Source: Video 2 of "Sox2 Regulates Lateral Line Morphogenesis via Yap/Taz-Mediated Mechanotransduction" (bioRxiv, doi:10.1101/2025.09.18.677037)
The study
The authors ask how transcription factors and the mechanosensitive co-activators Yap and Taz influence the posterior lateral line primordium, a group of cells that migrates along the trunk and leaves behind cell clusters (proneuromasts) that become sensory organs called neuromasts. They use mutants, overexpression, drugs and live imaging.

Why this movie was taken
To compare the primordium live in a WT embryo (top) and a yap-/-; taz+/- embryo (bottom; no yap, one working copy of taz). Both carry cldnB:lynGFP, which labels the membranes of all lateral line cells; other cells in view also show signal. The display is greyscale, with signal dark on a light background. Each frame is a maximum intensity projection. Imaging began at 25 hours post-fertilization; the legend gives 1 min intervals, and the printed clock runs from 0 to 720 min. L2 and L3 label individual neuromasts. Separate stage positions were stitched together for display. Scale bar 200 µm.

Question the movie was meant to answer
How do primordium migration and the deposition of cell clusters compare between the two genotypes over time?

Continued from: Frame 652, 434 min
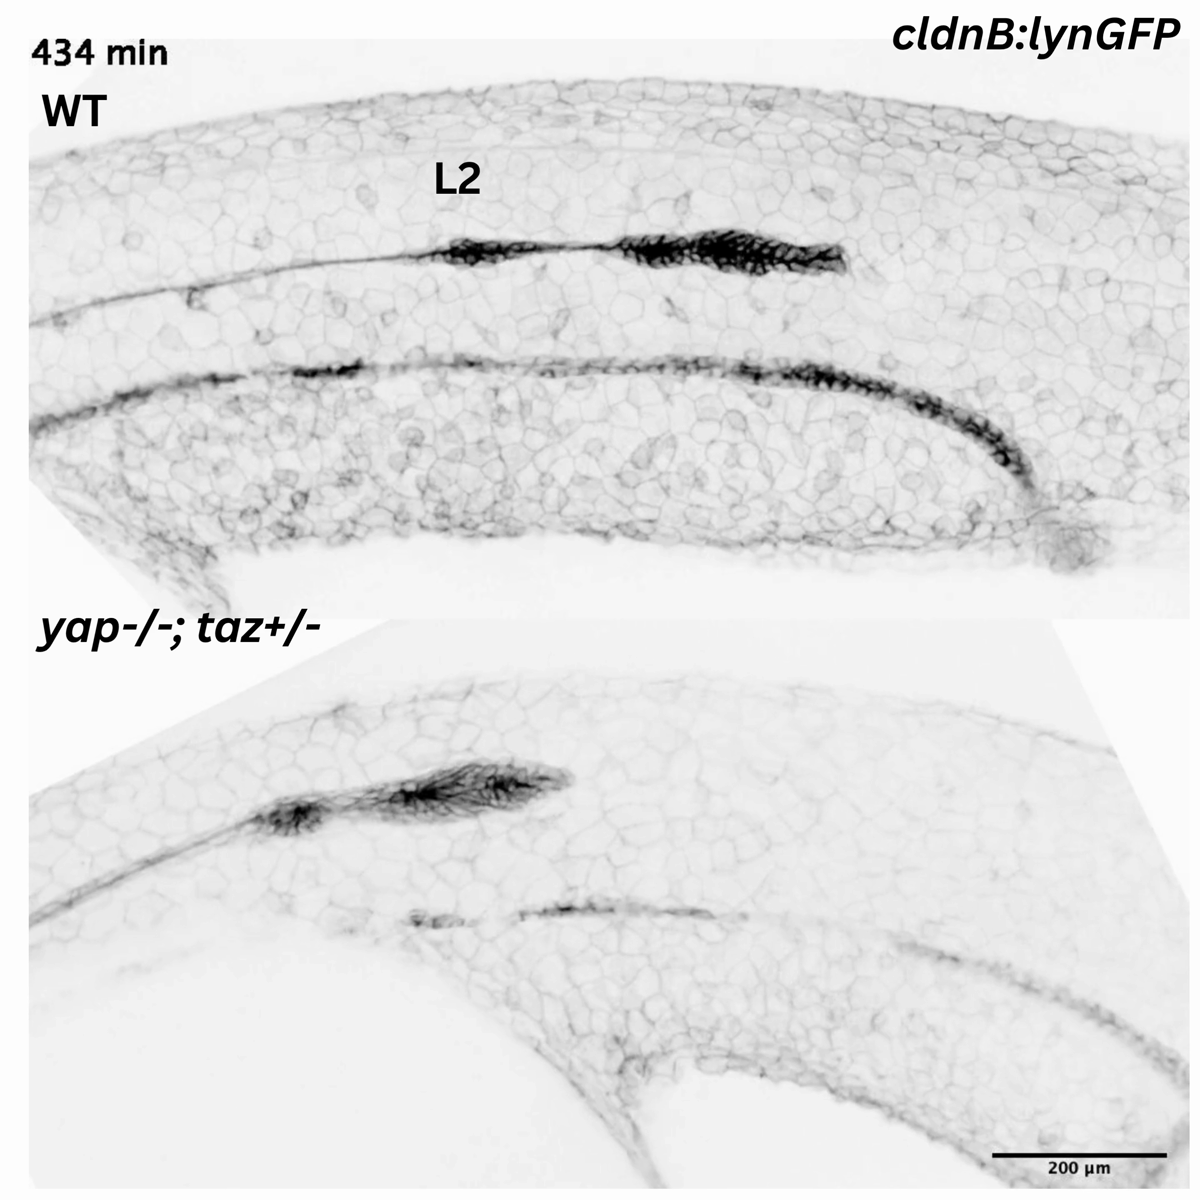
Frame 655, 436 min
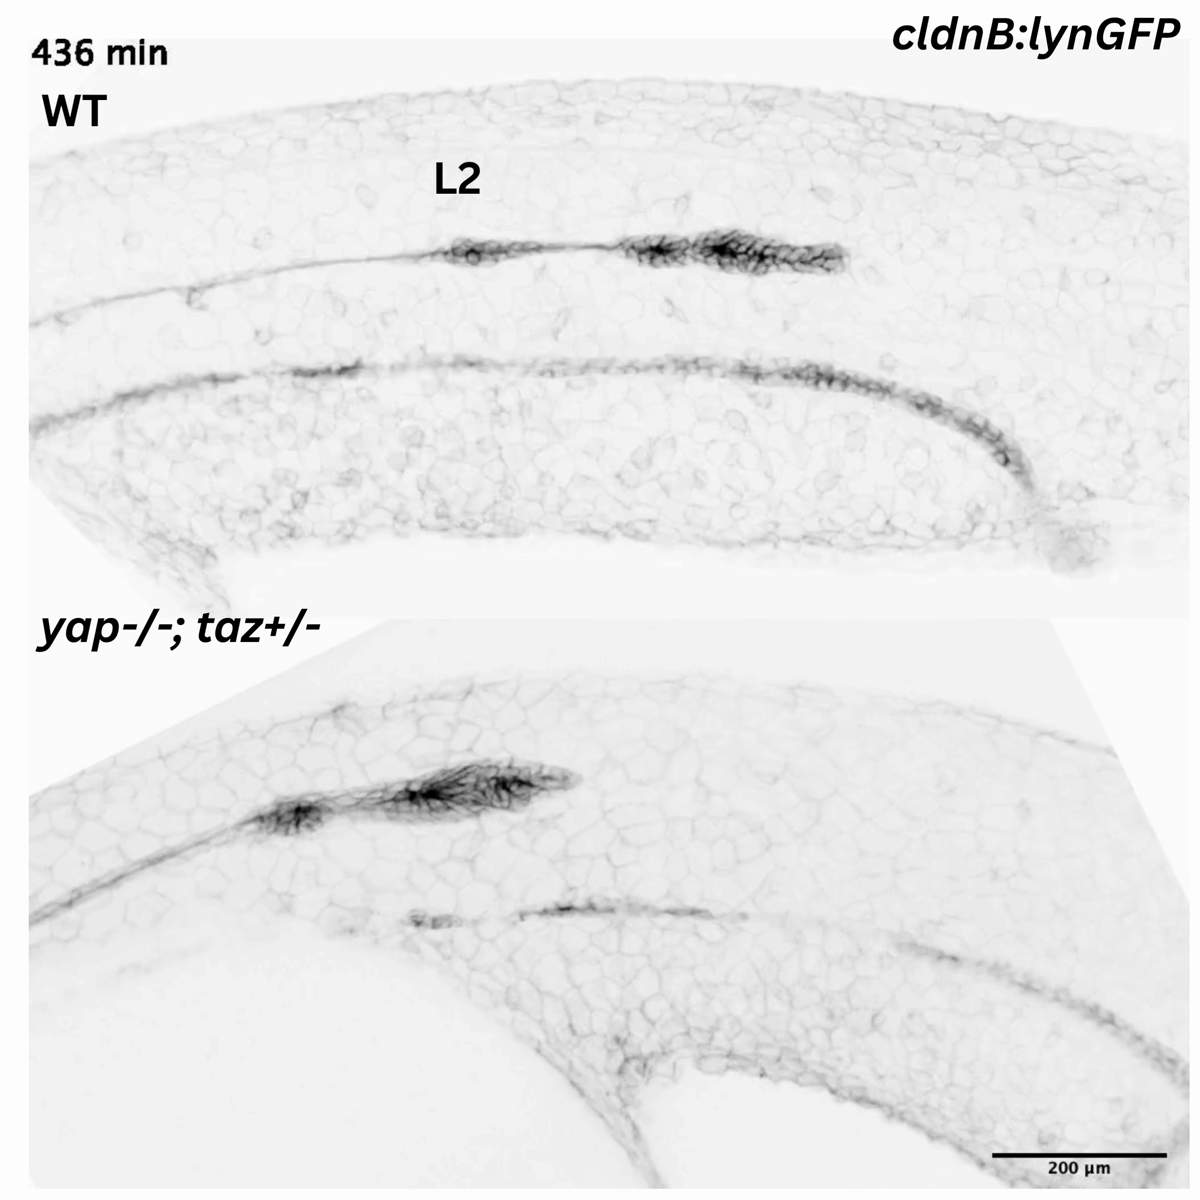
Neither primordium completes a deposition step in these two minutes. Both fronts gain only a few micrometres, as continued crawling predicts, while L2 and the mutant's rear knot stay in place and attached.

WT membrane signal falls again in primordium, skin and duct together, a display change that unmasks how the leading group is organized. Its cells converge on two separate foci, one in the rear third and a stronger one in the middle, with a slight cleft between them. These are probably successive rosettes, the rear one being the likeliest next proneuromast. Ahead of them, cells keep open outlines, consistent with less organized progenitors. This corrects my remark that WT rosettes look less distinct than the mutant's: saturation was hiding them.

L2 now shows one rounded cell outline, possibly a cell preparing to divide, but a single view cannot confirm that. The mutant keeps its waist and two forward foci, so its partial separation persists.

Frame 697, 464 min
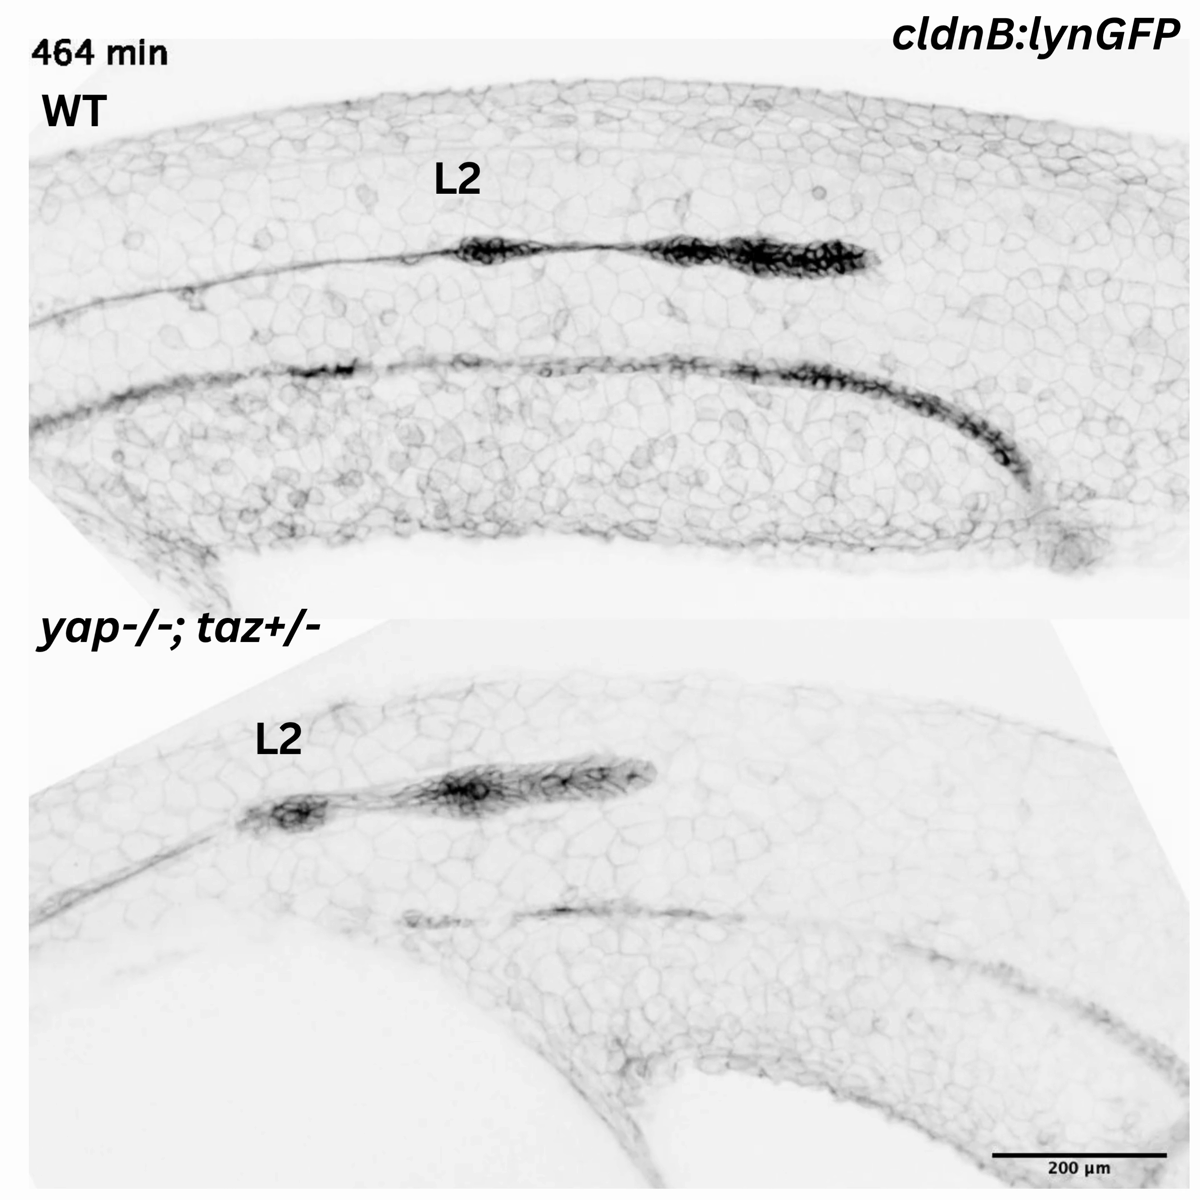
The mutant primordium is now leaving a proneuromast, labelled L2, behind. This cluster scarcely moves while the front advances steadily by about 90 µm, roughly 3 µm/min. The larger of the two forward foci gains only about 50 µm, so the leading body stretches to nearly 300 µm and thins toward its tip. The cells linking it to L2 are drawn into a longer, narrower neck of several membrane strands. L2 loosens slightly but keeps its central focus, consistent with a retained rosette. Fast leaders pulling away from an anchored cluster probably drive this separation, although release is incomplete.

The WT front gains only about 30 µm, so the mutant is again faster here and its deficit in position still reflects the earlier stall. The WT leading body keeps its length as its rear advances equally, extending the strand to about 115 µm, while L2 drifts perhaps 10 to 15 µm. Mutant L2 lies over the yolk ball, whereas WT L2 lies above the extension.

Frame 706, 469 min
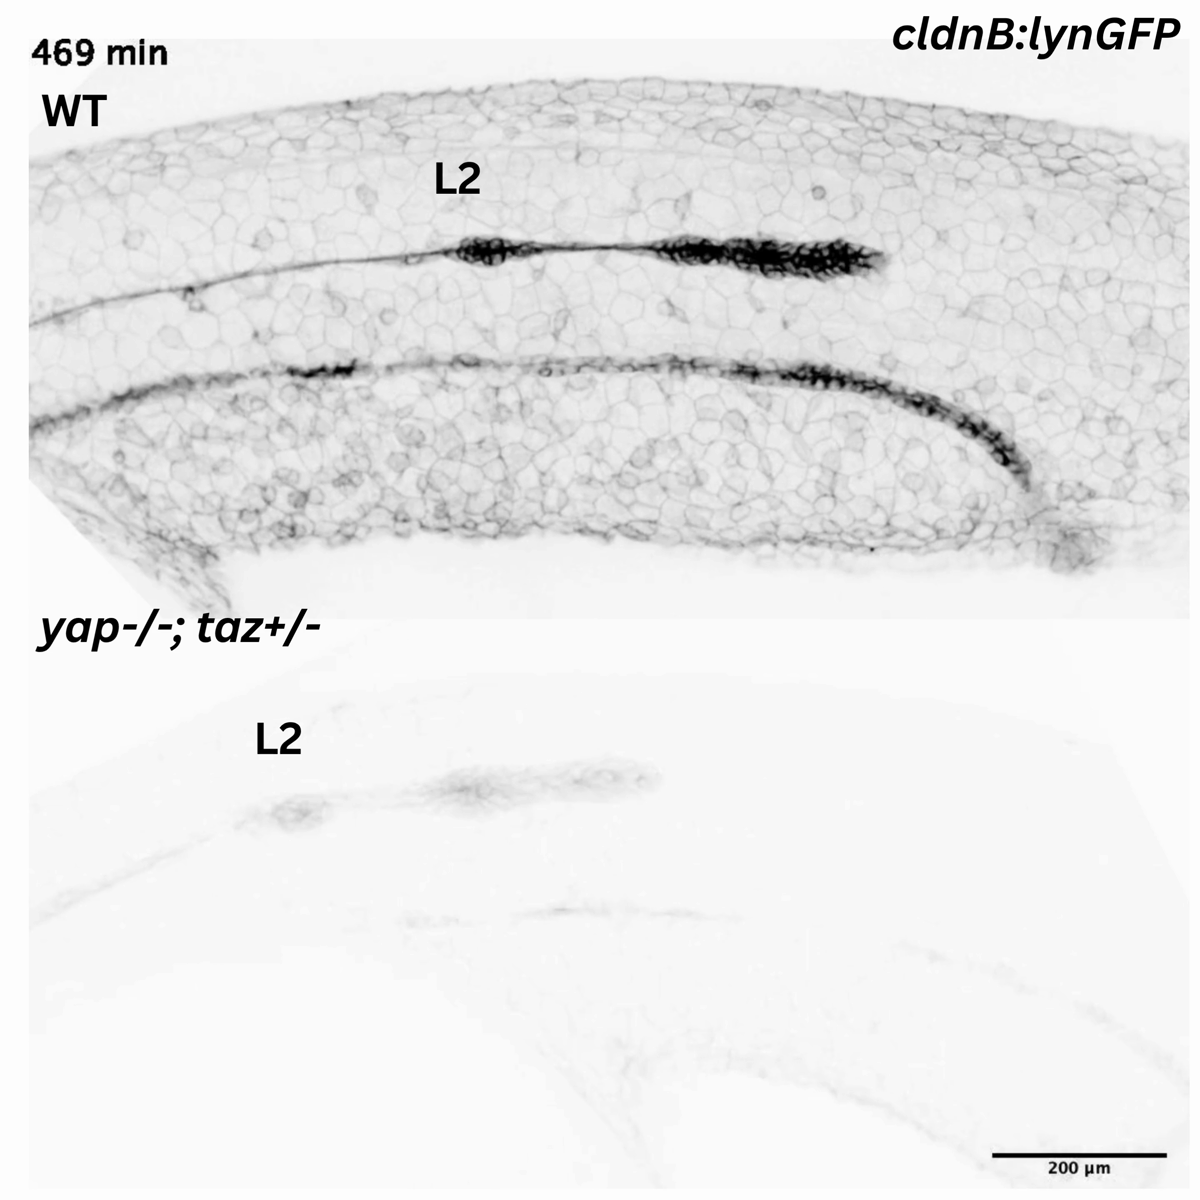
Both primordia keep crawling tailward, but neither completes a deposition step in these five minutes. The WT leading group advances by perhaps 5 to 10 µm at both front and rear, so its cells move together without obvious stretching. L2 holds its place and remains linked to the leading group by its thin strand, probably future interneuromast cells.

The mutant front gains only about 5 µm, less than the roughly 15 µm its recent speed predicts. That may be a brief slowing, but the tip is now too faint to judge. Its L2 stays anchored and the larger forward focus persists, with a faint neck still joining them, so separation remains incomplete and both apparent rosettes are retained.

Membrane signal falls in the mutant primordium, skin and duct together, a display change rather than loss of lynGFP or cell adhesion. The apparently thinner neck is therefore not evidence that its cells have let go.

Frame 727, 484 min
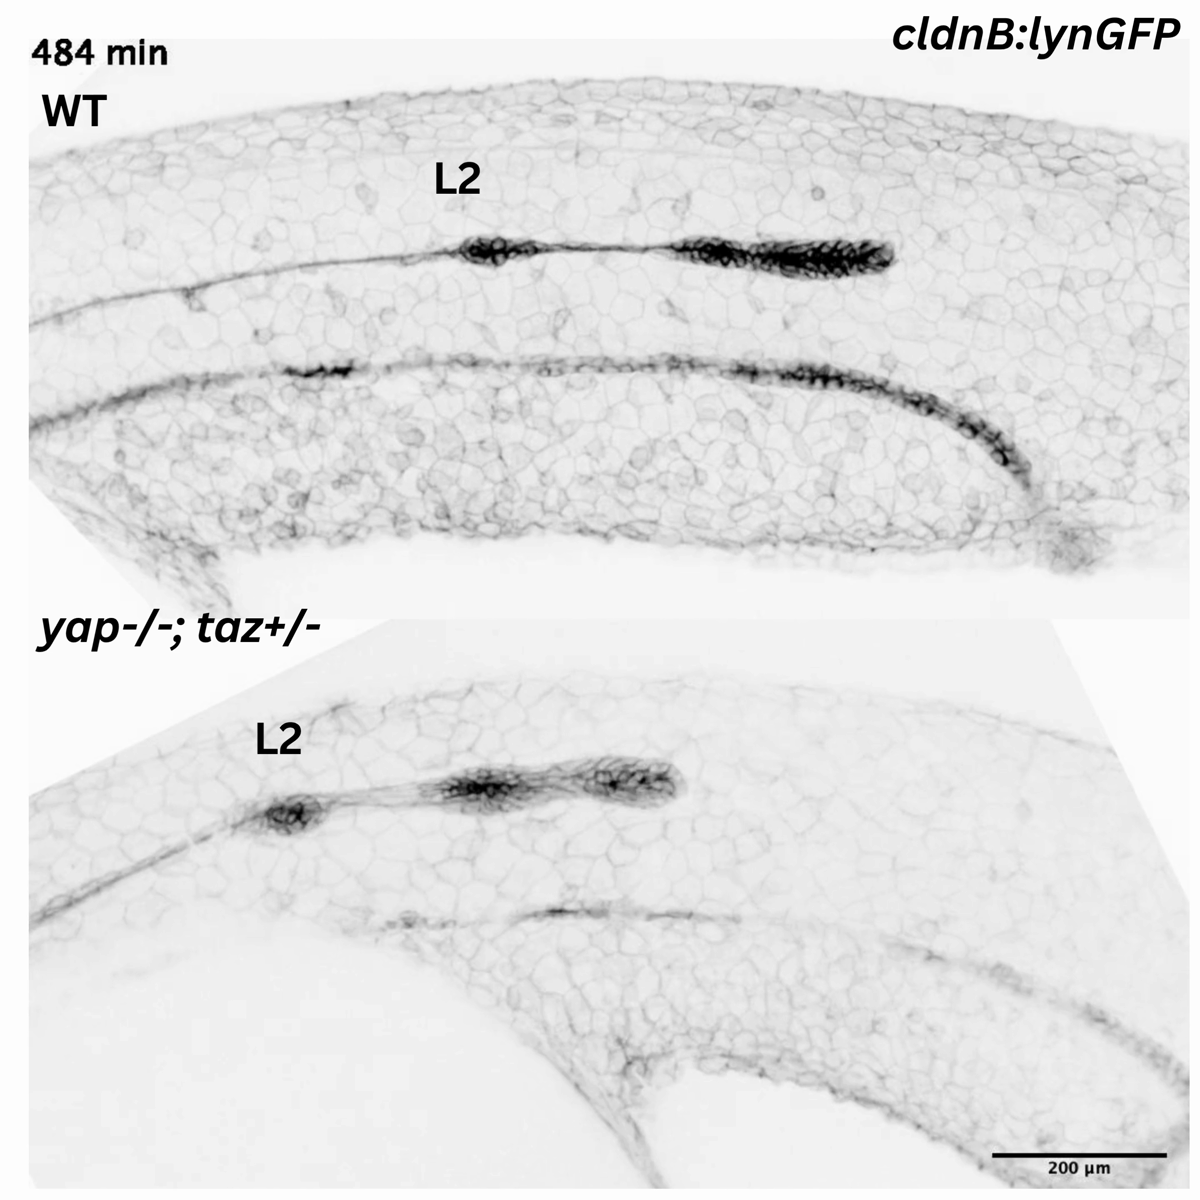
The mutant leading group keeps pulling away from its anchored L2 while also dividing itself into two domains. Its front gains about 25 µm in 15 minutes, so the slowing I suspected was brief at most. The next rosette-like focus advances only about 10 µm, and a shallow waist now lies between it and the rounded front, the same differential movement that preceded L2's separation. This focus is probably the next proneuromast, still broadly joined to the leaders. L2 gains no tailward ground and may settle slightly rearward. With the display restored, continuous membrane strands still bridge the lengthening neck, so its cells have not let go.

WT is at a similar step: a clearer cleft sets off the rear third around its focus, although lower saturation helps reveal it. The front advances about 10 to 15 µm and L2 perhaps 5 µm, so the mutant is again faster. Reduced Yap/Taz thus still allows organization of a second cluster here.

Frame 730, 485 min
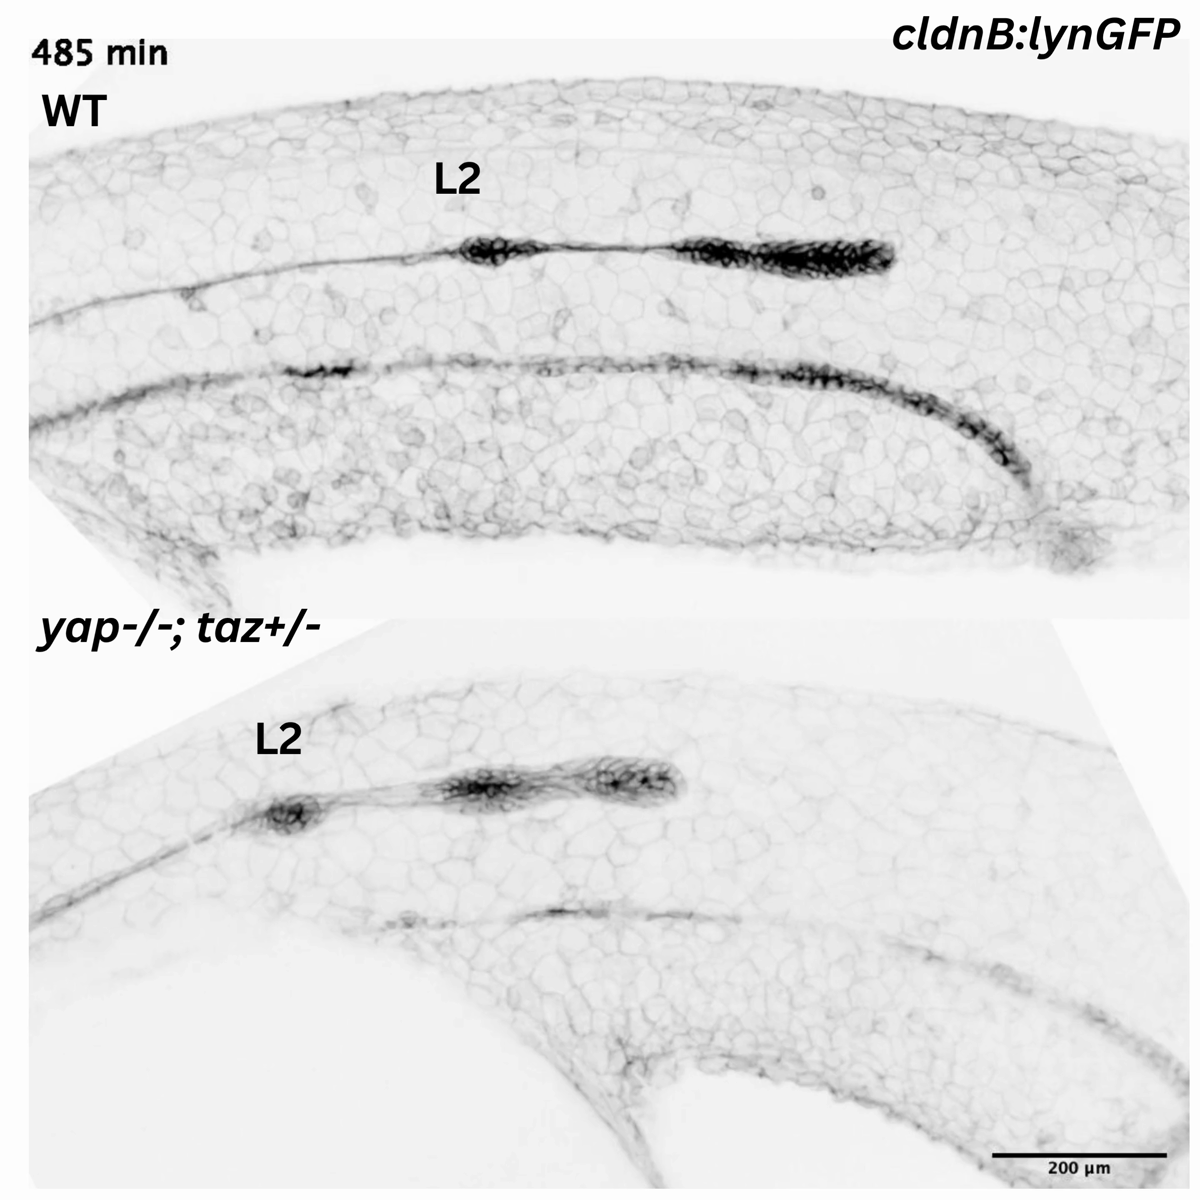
Neither primordium visibly advances, reshapes or releases a cluster in this one minute. At the 1 to 2 µm/min both fronts have averaged recently, only a micrometre or two of crawling is expected, too little to resolve here, so this is not evidence of a pause.

The mutant L2 stays anchored, with its membranes still converging on a central focus, and several fine membrane strands still run along the neck to the next rosette-like focus. That focus remains joined to the rounded leading group across the shallow waist. Their persistence supports reading these as stable tissue domains, with cells still connected as the group stretches. In WT, L2 keeps its tether and the leading group keeps its rear cleft, so the next proneuromast is probably set apart but still attached. The comparison between genotypes is unchanged.

